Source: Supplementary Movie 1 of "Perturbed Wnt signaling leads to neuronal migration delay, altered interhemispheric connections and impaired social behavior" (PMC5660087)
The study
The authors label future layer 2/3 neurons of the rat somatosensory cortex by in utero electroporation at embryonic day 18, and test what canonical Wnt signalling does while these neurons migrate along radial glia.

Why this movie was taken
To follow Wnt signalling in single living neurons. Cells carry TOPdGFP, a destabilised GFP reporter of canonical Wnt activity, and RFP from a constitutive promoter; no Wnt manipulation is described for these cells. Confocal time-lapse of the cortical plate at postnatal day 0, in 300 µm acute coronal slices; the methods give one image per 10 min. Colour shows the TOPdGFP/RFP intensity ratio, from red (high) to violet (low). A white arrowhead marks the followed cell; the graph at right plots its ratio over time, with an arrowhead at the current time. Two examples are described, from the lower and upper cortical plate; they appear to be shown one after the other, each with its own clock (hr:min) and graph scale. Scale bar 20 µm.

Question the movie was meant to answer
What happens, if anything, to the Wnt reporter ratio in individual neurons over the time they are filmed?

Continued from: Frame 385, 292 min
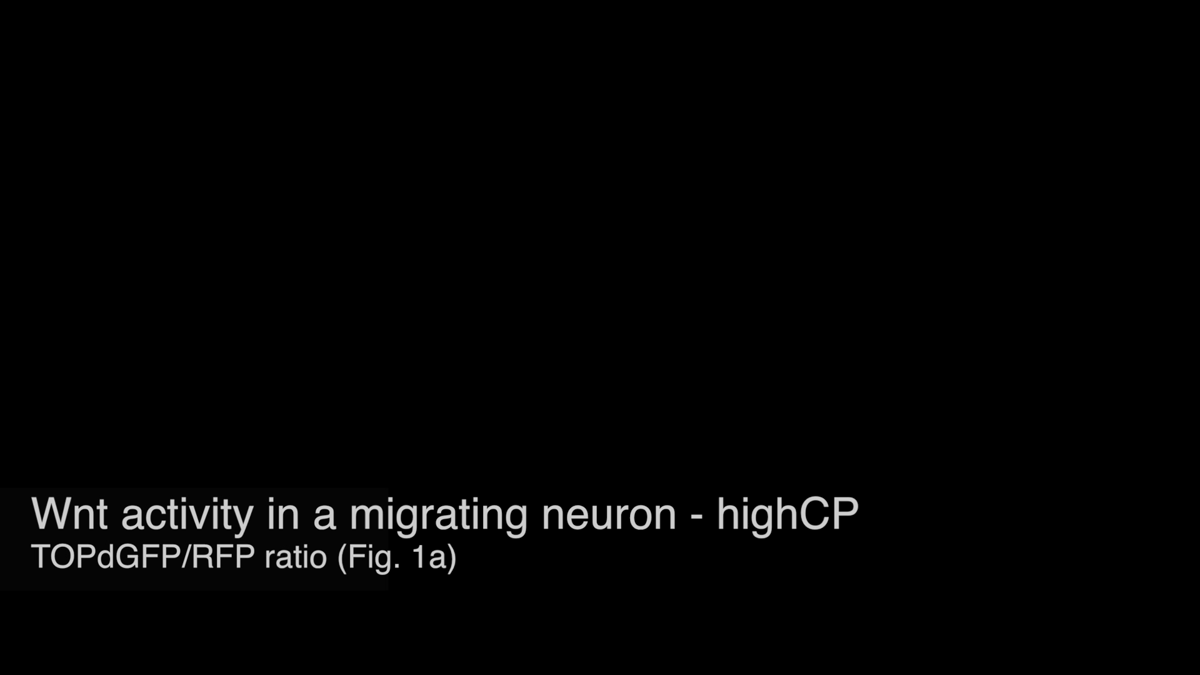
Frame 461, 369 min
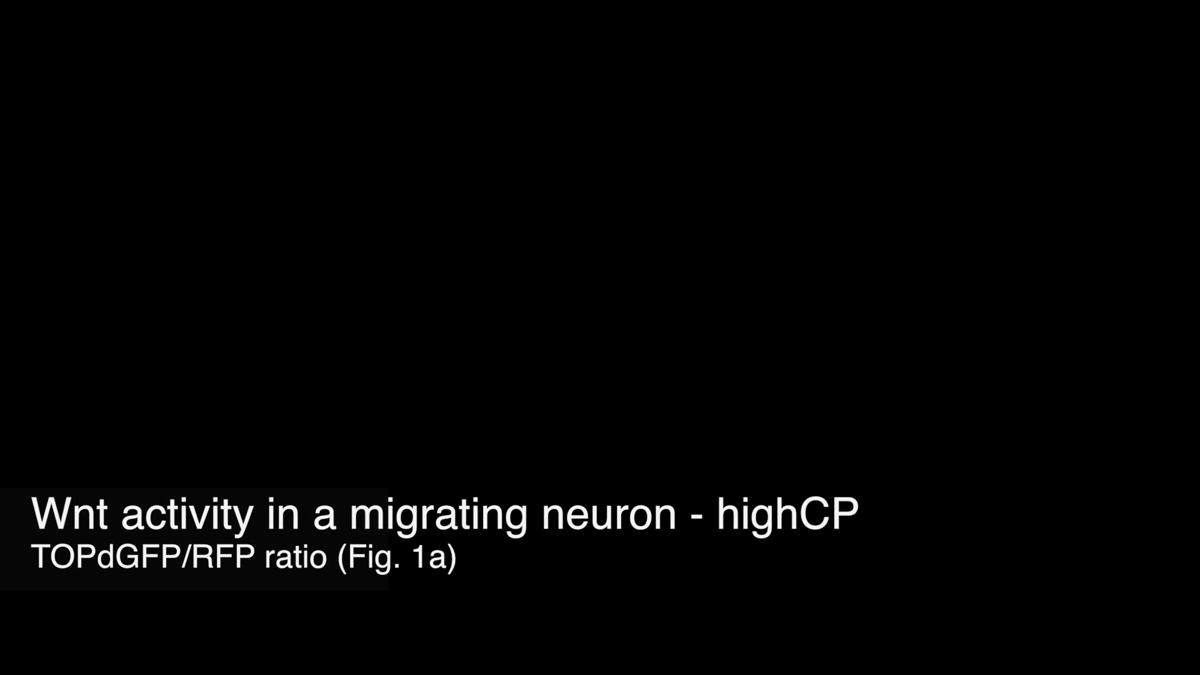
The upper cortical plate neuron has still not appeared: only its title is shown throughout, so this interval carries no information about Wnt output or migration, and no biological time has passed for either cell.

The question carried forward is therefore unchanged. The first neuron showed that TOPdGFP/RFP can rise about fourfold in a cell that keeps translocating; what remains open is whether a neuron higher in the plate sustains that output or loses it while still moving. When the second cell appears, its starting level and the timing of any change relative to its soma steps will matter most. Because the reporter lags transcription, a fall in ratio would mean that TCF/LEF output had dropped somewhat before it became visible.

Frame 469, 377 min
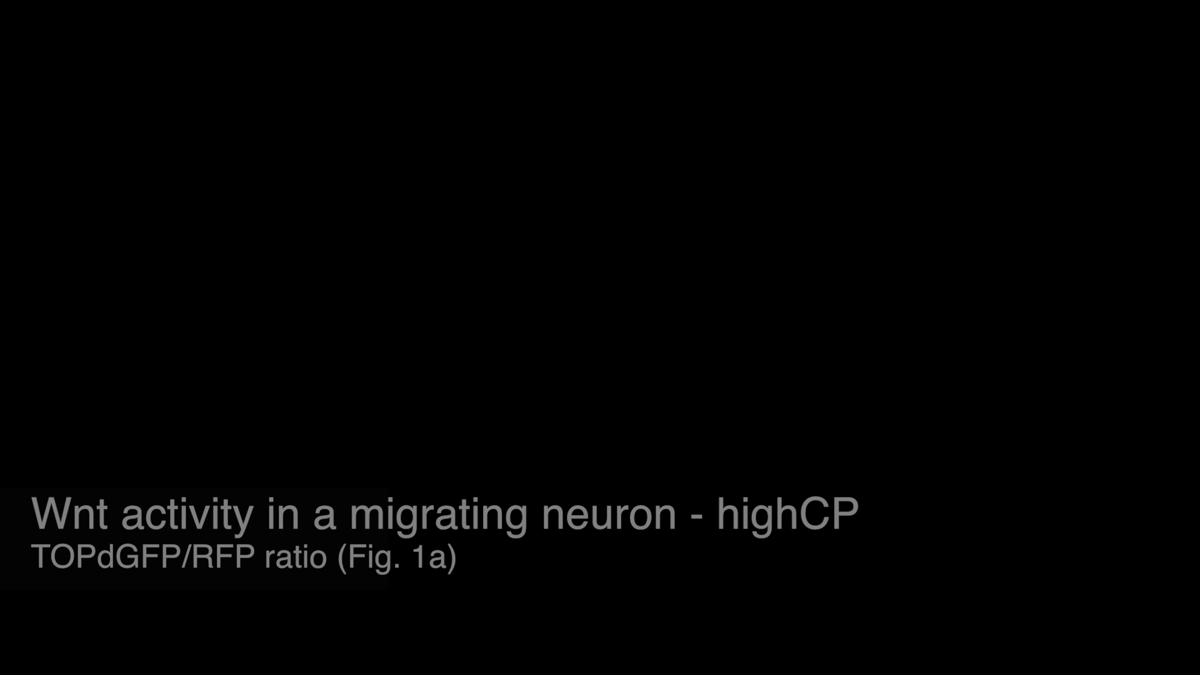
No neuron is visible yet: the title for the upper cortical plate example is only fading out, so neither Wnt output nor migration can be read, and this interval adds no biological time.

When the second cell appears, its own trace must be judged against its own starting level. A high ratio at the outset would fit the idea that neurons reach the upper plate with Wnt transcription already engaged, as the first cell's rise suggests, but it could equally reflect cell-to-cell variation, which was large among neighbours in the lower plate. The more telling evidence will be change within the cell: whether the short-lived reporter is replenished or decays as the soma moves.

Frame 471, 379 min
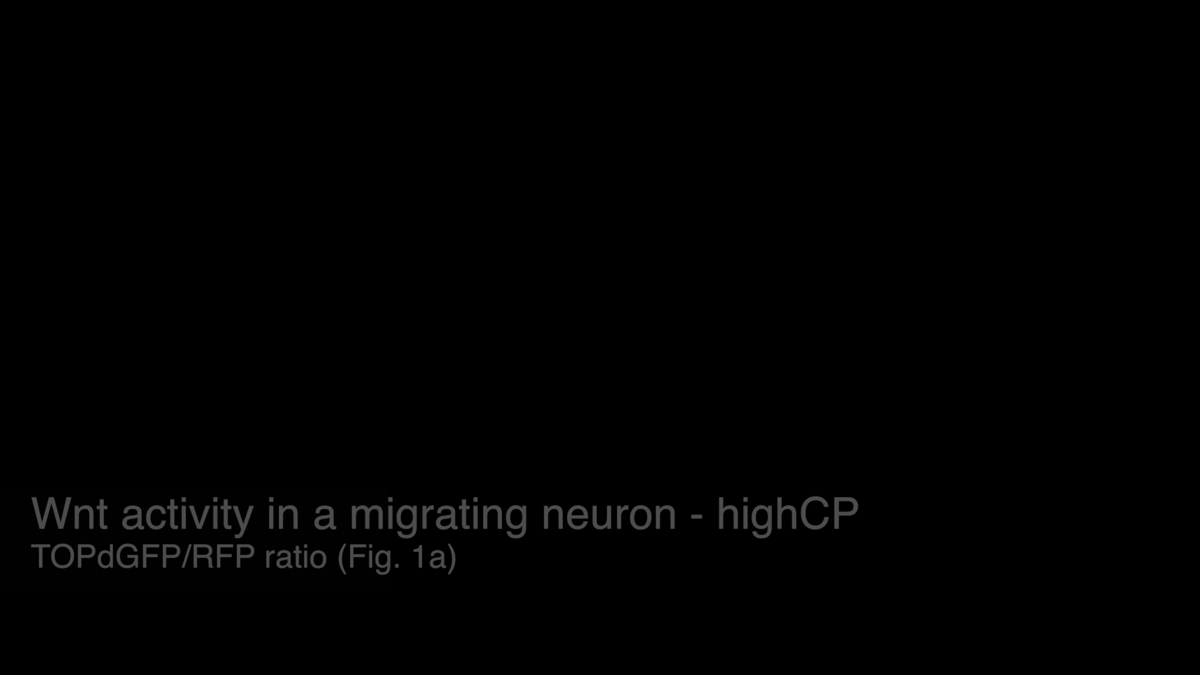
The upper cortical plate neuron is still not in view: its title is only fading further, so this interval shows no Wnt output and no migration, and no biological time has passed for either cell.

The evidence therefore stands where the first neuron left it, with a roughly fourfold rise in TOPdGFP/RFP during continued translocation. One caution applies to reading the second cell. If its ratio falls, reduced TCF/LEF transcription is the likeliest cause, because the destabilised GFP disappears unless it is replaced, but RFP accumulating from its constitutive promoter would also lower the ratio without any loss of signalling. A quick fall over a few hours would favour a real drop in Wnt output, whereas a slow drift would be harder to interpret.

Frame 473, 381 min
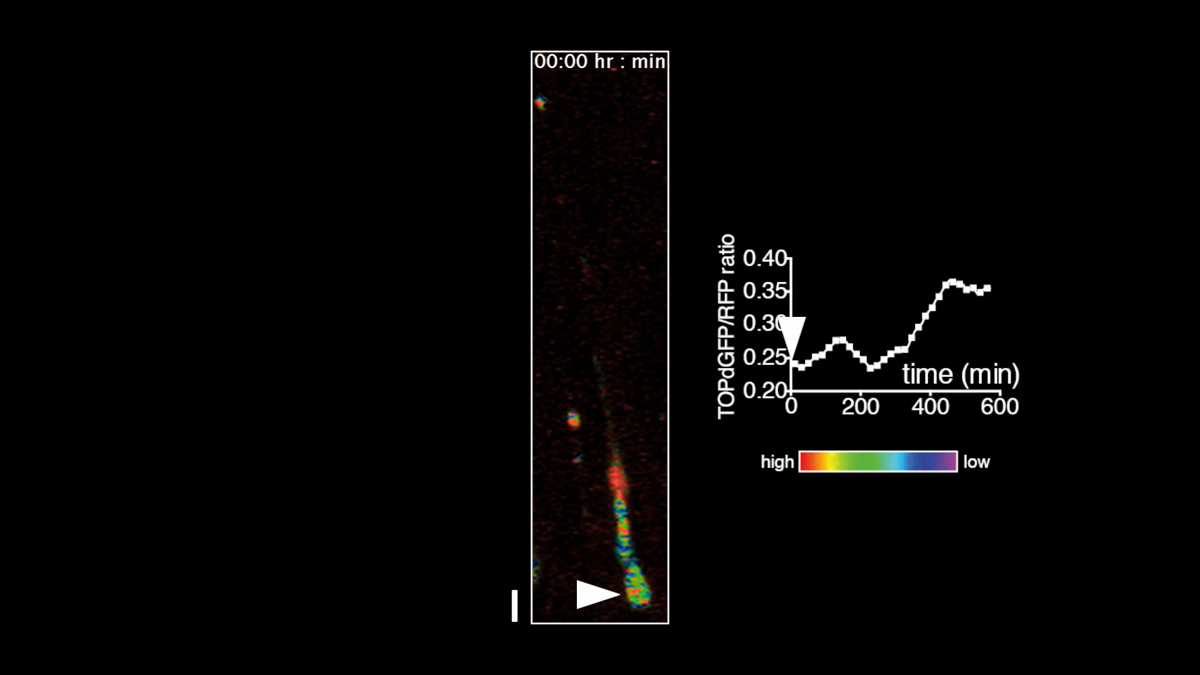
The upper cortical plate neuron begins with an intermediate Wnt output and the shape of a cell in radial migration. Its compact soma carries a thick proximal leading process about 50 µm long, and a faint thread continues to roughly 150 µm, presumably pialward. One time point cannot show movement, but the long process suggests it has not yet settled.

The plotted TOPdGFP/RFP ratio starts near 0.24, so TCF/LEF transcription is probably already engaged, although comparing its absolute level with the first cell's is unsafe. The soma is mottled. A separate high-ratio stretch about 20-25 µm long lies where the thick process ends. It may be part of another neuron overlapping the process, since the reporter is made from nuclear transcription and a sharp local step within one cell would be hard to explain.

The full graph shows a small rise and fall before a sustained climb to about 0.36, then a near-plateau. What matters now is how the cell's movement relates to that fluctuation and climb.

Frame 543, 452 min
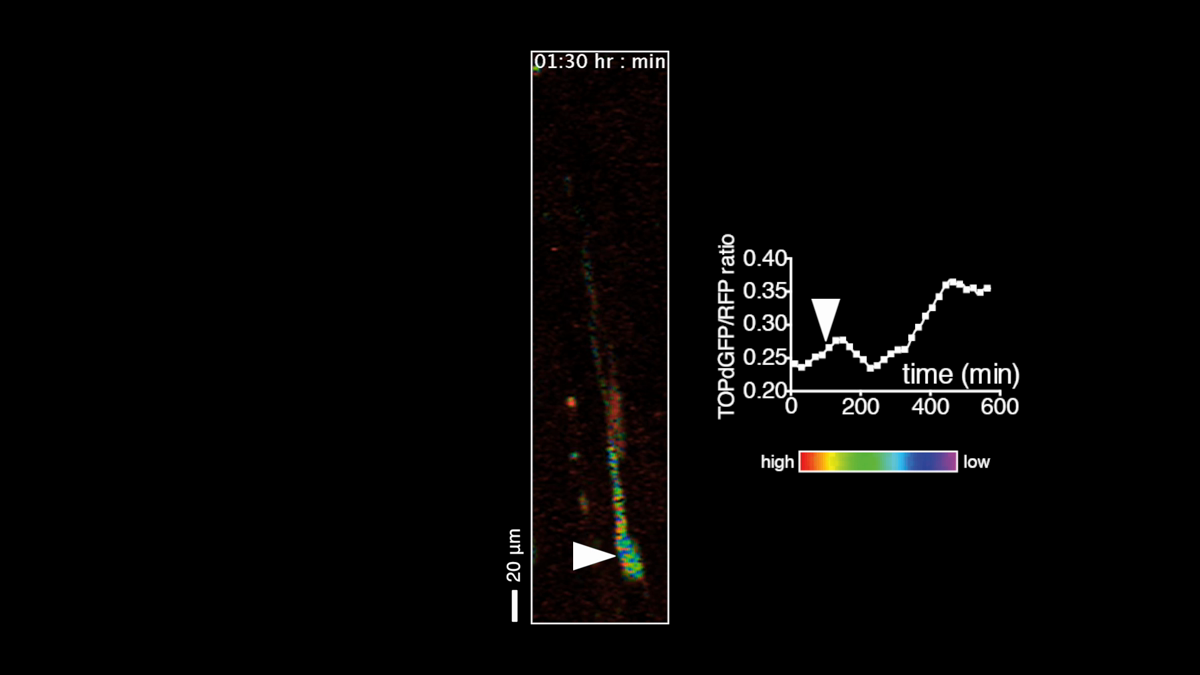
The upper cortical plate neuron is migrating radially while its Wnt output rises slightly. Its soma advances about 20 µm pialward by 1:30 on the movie's clock, roughly 5 µm in the first 40 min and 15 µm in the next 50, with the rear following. It travels into a long leading process that narrows ahead of it, as in the glia-guided locomotion known for neurons crossing the cortical plate (PMC4682034). The distal thread becomes traceable to about 200 µm from the soma, but faint segments were already there at the start, so better visibility may explain this as well as growth.

The plotted TOPdGFP/RFP ratio dips marginally, then rises from about 0.24 to 0.255. This is too small to stand out in the mottled soma and need not be a response to the faster movement.

The high-ratio stretch elongates, shifts about 40 µm pialward, dims and now lies partly beside the thread. It moves farther than the followed soma, which supports an overlapping, out-of-focus neuron.

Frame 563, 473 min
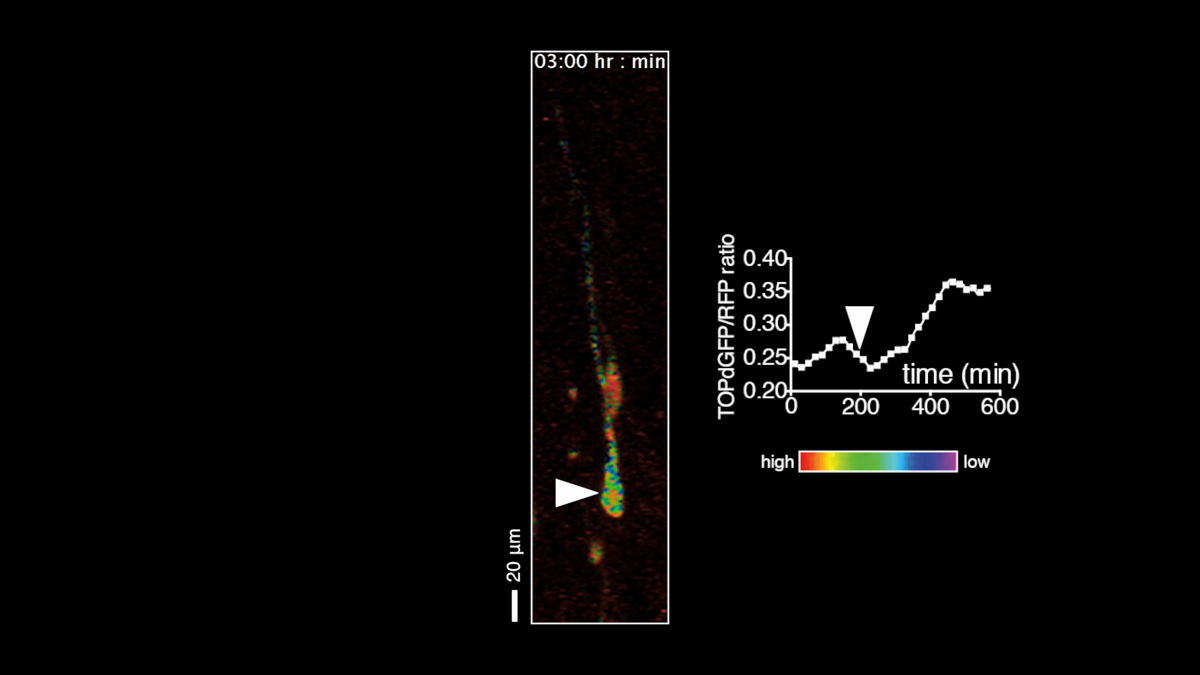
The upper cortical plate neuron completes a strong migratory step while its modest Wnt rise peaks and reverses. Its soma advances only about 5 µm from 1:30 to 2:00, then roughly 20 µm by 2:20, and slows to a near-stall by 3:00, about 40 µm in all. The front bulges before the tapered rear draws in and the cell body becomes compact at 2:50, again fitting delayed rear contraction. Small fragments alongside barely move, so tissue drift cannot explain this.

The plotted TOPdGFP/RFP ratio peaks near 0.28 from 2:10 to 2:30, around and just after the fast phase, then falls to about 0.26. TCF/LEF transcription may have eased, but the reporter's lag and the small change prevent linking it to the step; the mottled soma shows no matching fall.

The high-ratio stretch rounds into a soma-like body and advances only about 14 µm, so it behaves as a separate neuron. The leading thread is traceable farther pialward, through growth or better focus.

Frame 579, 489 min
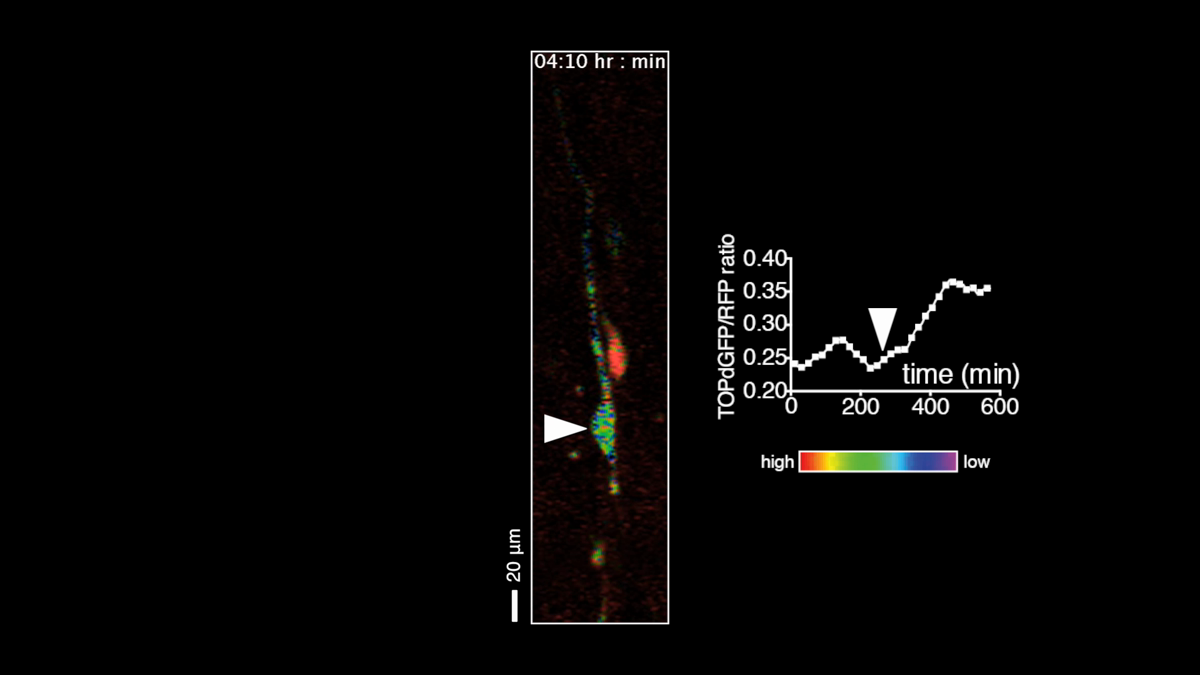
The upper cortical plate neuron makes a second large migratory step, this time at the low point of its Wnt reporter. Its soma nearly stalls until 3:30 and shifts about 6 µm by 3:40, then travels some 35 µm by 4:10. By 4:00 the cell body bulges forward into the proximal leading process while a long tapered rear lags. By 4:10 the soma is compact, with a thin trailing process and small swelling left where the rear had been. Forward movement of the nucleus followed by rear contraction is the likely mechanism, though neither nucleus nor motors are visible.

By the clock, the plotted TOPdGFP/RFP ratio bottoms out near 0.235 at about 3:50 and has barely begun to recover by 4:10. The previous step fell near a small peak, so reporter level does not set the timing of individual steps, although its lag could hide brief signalling changes.

The high-ratio neuron elongates, advances about 24 µm and rounds up beside the followed cell's process, now clearly separate. Neurons with very different Wnt output can thus step along the same route.

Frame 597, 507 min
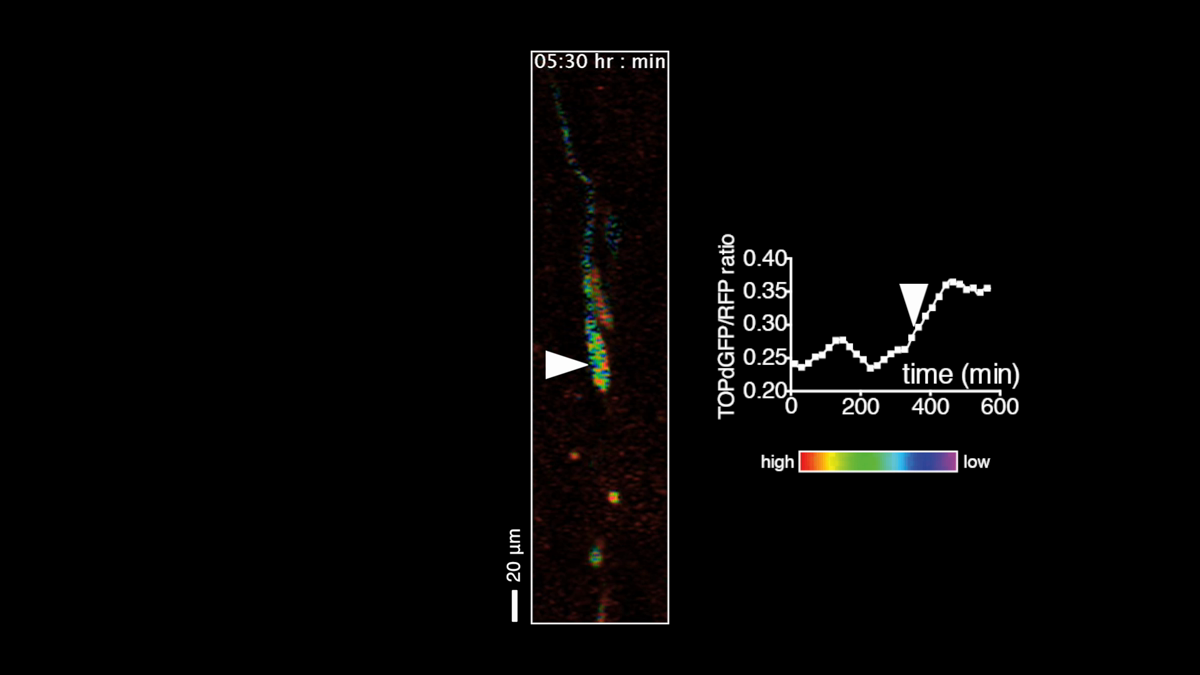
The upper cortical plate neuron takes a third large migratory step while its Wnt output has recovered only partway. From 4:10 to 5:10 its soma creeps about 12 µm, while the proximal leading process thickens into a cone ahead of the cell body. By 5:30 the soma and its rear have jumped about 26 µm into that dilation, leaving the cell stretched. The swelling on its trailing process separates by 4:20 and stays behind, as would a shed remnant or one joined by a thread too thin to see.

By the clock, the plotted TOPdGFP/RFP ratio rises from about 0.24 to 0.26 by 5:10 and rests on a short shelf there through the step, still below its earlier peak, although the graph marker is already past the shelf. The recovery implies renewed TCF/LEF transcription, but the jump itself comes without an immediate change in the reporter.

The high-ratio neuron also elongates and advances, pressing against the followed process. Its signal could now contaminate the measurement, so any rise from here must be checked against their separation.

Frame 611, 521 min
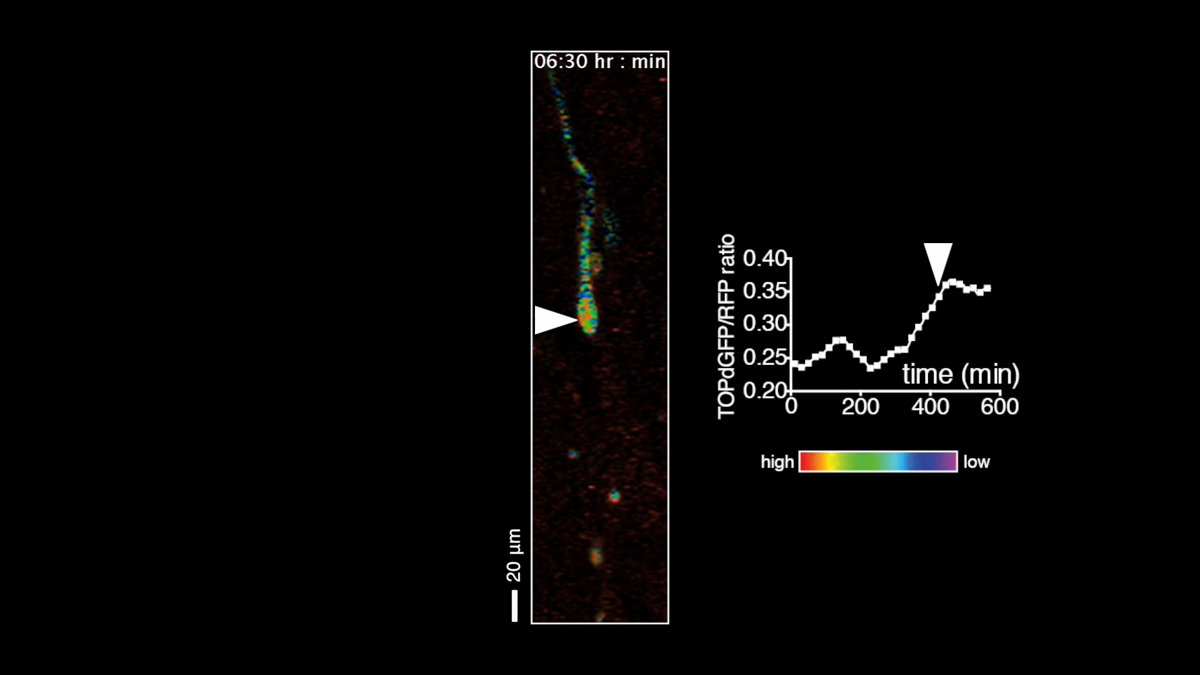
The upper cortical plate neuron finishes its third migratory step as its Wnt output climbs steeply. Its rear draws in about 22 µm by 5:50 and 35 µm by 6:30, while the soma centre advances about 28 µm, so the stretched cell body becomes compact. This is again consistent with rear contraction. After 5:50 the soma mostly creeps. The bend in its leading process stays in place while the distance to the soma shortens, so the cell is still moving into an established process.

By the clock, the plotted TOPdGFP/RFP ratio leaves its shelf at about 0.26 and reaches 0.31, passing its earlier peak, although the graph marker runs some 20-30 min ahead. GFP synthesis is therefore probably outpacing degradation, which implies TCF/LEF transcription increased earlier.

The high-ratio neighbour's rear moves pialward, and by 6:20-6:30 only a small rounded profile remains, clear of the followed soma, perhaps because most of it left focus. The rise continues as they separate, which makes signal contamination unlikely.

